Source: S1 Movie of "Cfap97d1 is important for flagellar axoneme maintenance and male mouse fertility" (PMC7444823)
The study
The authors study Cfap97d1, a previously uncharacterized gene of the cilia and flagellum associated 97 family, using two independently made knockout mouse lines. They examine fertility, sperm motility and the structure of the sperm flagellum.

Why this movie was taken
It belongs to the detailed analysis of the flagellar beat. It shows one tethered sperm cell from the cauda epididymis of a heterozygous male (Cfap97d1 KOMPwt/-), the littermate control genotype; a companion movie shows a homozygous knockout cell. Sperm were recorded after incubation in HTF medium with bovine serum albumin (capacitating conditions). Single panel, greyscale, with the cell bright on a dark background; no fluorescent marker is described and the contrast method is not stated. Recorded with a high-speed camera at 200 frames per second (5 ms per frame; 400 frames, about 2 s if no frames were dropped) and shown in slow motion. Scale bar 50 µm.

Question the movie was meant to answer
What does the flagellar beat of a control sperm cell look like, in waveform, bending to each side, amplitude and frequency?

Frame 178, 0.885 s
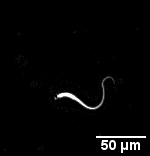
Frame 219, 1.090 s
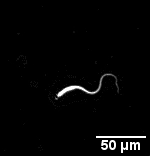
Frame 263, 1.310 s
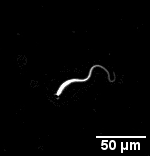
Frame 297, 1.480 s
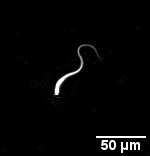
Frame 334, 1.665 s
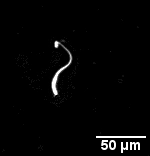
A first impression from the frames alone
A control flagellum switches reversibly between a long-wave beat and a short-wave, faster beat. Seen: the tail carries roughly one long wave (about 70 µm between like-sided bends) until about 0.9 s. It then carries shorter waves (35-50 µm) at about 14-25 Hz until about 1.55 s, and returns to long waves at about 7-9 Hz. A single fast beat near 0.5 s and the last beat at 1.995 s look like brief returns to the short mode. Inference: one axoneme can occupy two beat states within a second, with no change of medium described. This matters for the study because one averaged frequency or amplitude for a control cell would mix two states. Hyperactivation would not predict shallower, faster waves. A stochastic basal oscillator, transient calcium or cAMP changes, or changing contact with the glass could explain it.

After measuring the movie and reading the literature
One sperm tail speeds up, then slows
In one film of one normal mouse sperm, the tail beat nearly twice as fast for about 0.6 seconds with shorter waves and then slowed again, and the slower beats went with a deeper, longer bend at the base of the tail; the cause was not tested.

What could not be tested comes first. There is one control cell and one sustained bout; no calcium or cAMP signal, no firmly fixed head, no second control recording. The cause is therefore open, and nothing here extends beyond this cell.

The change itself is in the pixels. The tail was traced in all 400 frames and curvature plotted against arc length and time. From about frame 180 to 310, 12 of 24 complete beats average 11 frames (about 18 Hz); the other 12 average 20 frames (about 10 Hz), the last three being 7-8 Hz. A scan with no chosen window supports a bout (p = 0.001; 0.007 if one partial beat is merged). Wavelength falls to a median of 49 µm, from about 65-82 before, and rises to 62 after. A tracing-free signal gives the same beats except that partial one. Two earlier short beats interrupt the slow period, and the suggested return at the last frame cannot be judged.

Missing frames would raise apparent wave speed in the bout; it was 4.35 µm per frame, against 4.84 before. But speed drifted down through the movie, to 3.35 after the bout, so it is not constant. It simply changes much less than period, which ranges about threefold.

The base changes most clearly. Slow beats carry a deeper neck bend (rho 0.90 with period), and about three quarters of their extra time lies in one half-beat, although both halves lengthen. In two late beats a bend parks near 40 µm. These measures share frames with period and do not show that the neck sets it; neck bend barely predicts the next beat.

Two beat states are neither shown nor excluded. One component fits the periods better, but with 24 beats that test would usually miss two states 3 SD apart. I favour graded modulation with memory over several beats.

A change of tether is a serious rival: the cell turned faster during the bout and its neck bent less. Two short beats before the turning argue against it as sole cause. The knockout movie beats too differently to serve as a control.

The source paper averages each recording and plots nothing against time. Large cycle-time variability in tethered normal mouse sperm is published (PMC8159377). What remains is one cell in which that variability came as a bout. For this cell, one average frequency would hide a wide range.

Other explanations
Missing frames or splices (<5%): against, no duplicates; missing frames in the bout would raise apparent speed, yet speed in the bout is not above the earlier beats (4.35 vs 4.84 µm/frame); wavelength itself shortens. For: speed after the bout is lower (3.35), which alone would be compatible with a timing change, but cannot give a 2.4-fold period change.
Tracing or focus artefact (<5%): against, tracing-free ring signal, similar tail brightness in all windows. For: bright end-on tip spots in slow beats show some motion out of plane, so 2D wavelengths are approximate.
Changed contact with glass (about 35% as cause): for, the cell turns faster in the bout (1.42 rad/s in 180-260, 2.38 in 260-310, vs 0.58 before and 0.67 after) and the head-neck bend is weak in the bout. Against, short beats at frames 95 and 128 precede the sustained turning; the traced start moved only about 1 px on average. Turning may be a consequence. Not excluded.
Calcium or cAMP transient (about 25% as cause): no reporter or drug; untested.
Two-state switch (about 25% as a description; overlaps the causes): for, one sustained run of short beats, cut-free scan p = 0.001-0.007. Against, periods of 6.8-27 frames without a clear gap and short/long alternation at frames 79-160. BIC has low power.
Hyperactivation: deep slow beats could be its slow end; no asymmetry class or calcium measure here. Cannot tell.

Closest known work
Nearest: PMC8159377 (opened), tethered wild-type and Crisp2-knockout mouse sperm; cycle-time distributions over 40-60 cycles per cell and 'large variability in cycle times' and beating patterns; mean about 7 Hz. Same: within-cell variability in tethered normal mouse sperm. Left as new: in this 1 cell the variability came as a bout, with period, wavelength and neck bend changing together; I did not find that in the passages read, and did not examine its figures or source data.
PMC6357160 (opened): one tethered wild-type mouse sperm beating regularly at 11 Hz; contrast case.
PMC4354980 (opened): loosely tethered mouse sperm spin about the attachment; beat frequency did not alter after a change of orientation. No frequency bout described in passages read.
PMC5680276 (opened): tethered human sperm, rotation about the tether varies over time with second harmonic; related to unequal half-beats and turning.
PMC4448887 (opened): adhered human sperm with multiple-frequency beats after 4-AP; 1 of 10 undrugged cells showed between-beat heterogeneity.
PMC3973360 (opened): Chlamydomonas trans flagellum switches stochastically to a faster, attenuated mode for whole beats; closest true mode switch, other organism.
PMC10063217 (opened): curvature-threshold theory of beating.

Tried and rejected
Missing frames as cause. Tracing error. My own earlier claim of fixed wave speed: narrowed, since speed declined through the movie. My own claim that the pause alone changes: narrowed, since both half-beats lengthen. BIC as evidence against two states: too little power to count. Longest-run test: dependent on the cut, replaced by a cut-free scan. Neck bend as predictor of the next beat: no lead shown. Knockout movie as control: not comparable. Hook side of the held bend: unresolved at about 1 µm/px. Final return at 1.995 s: incomplete beat.

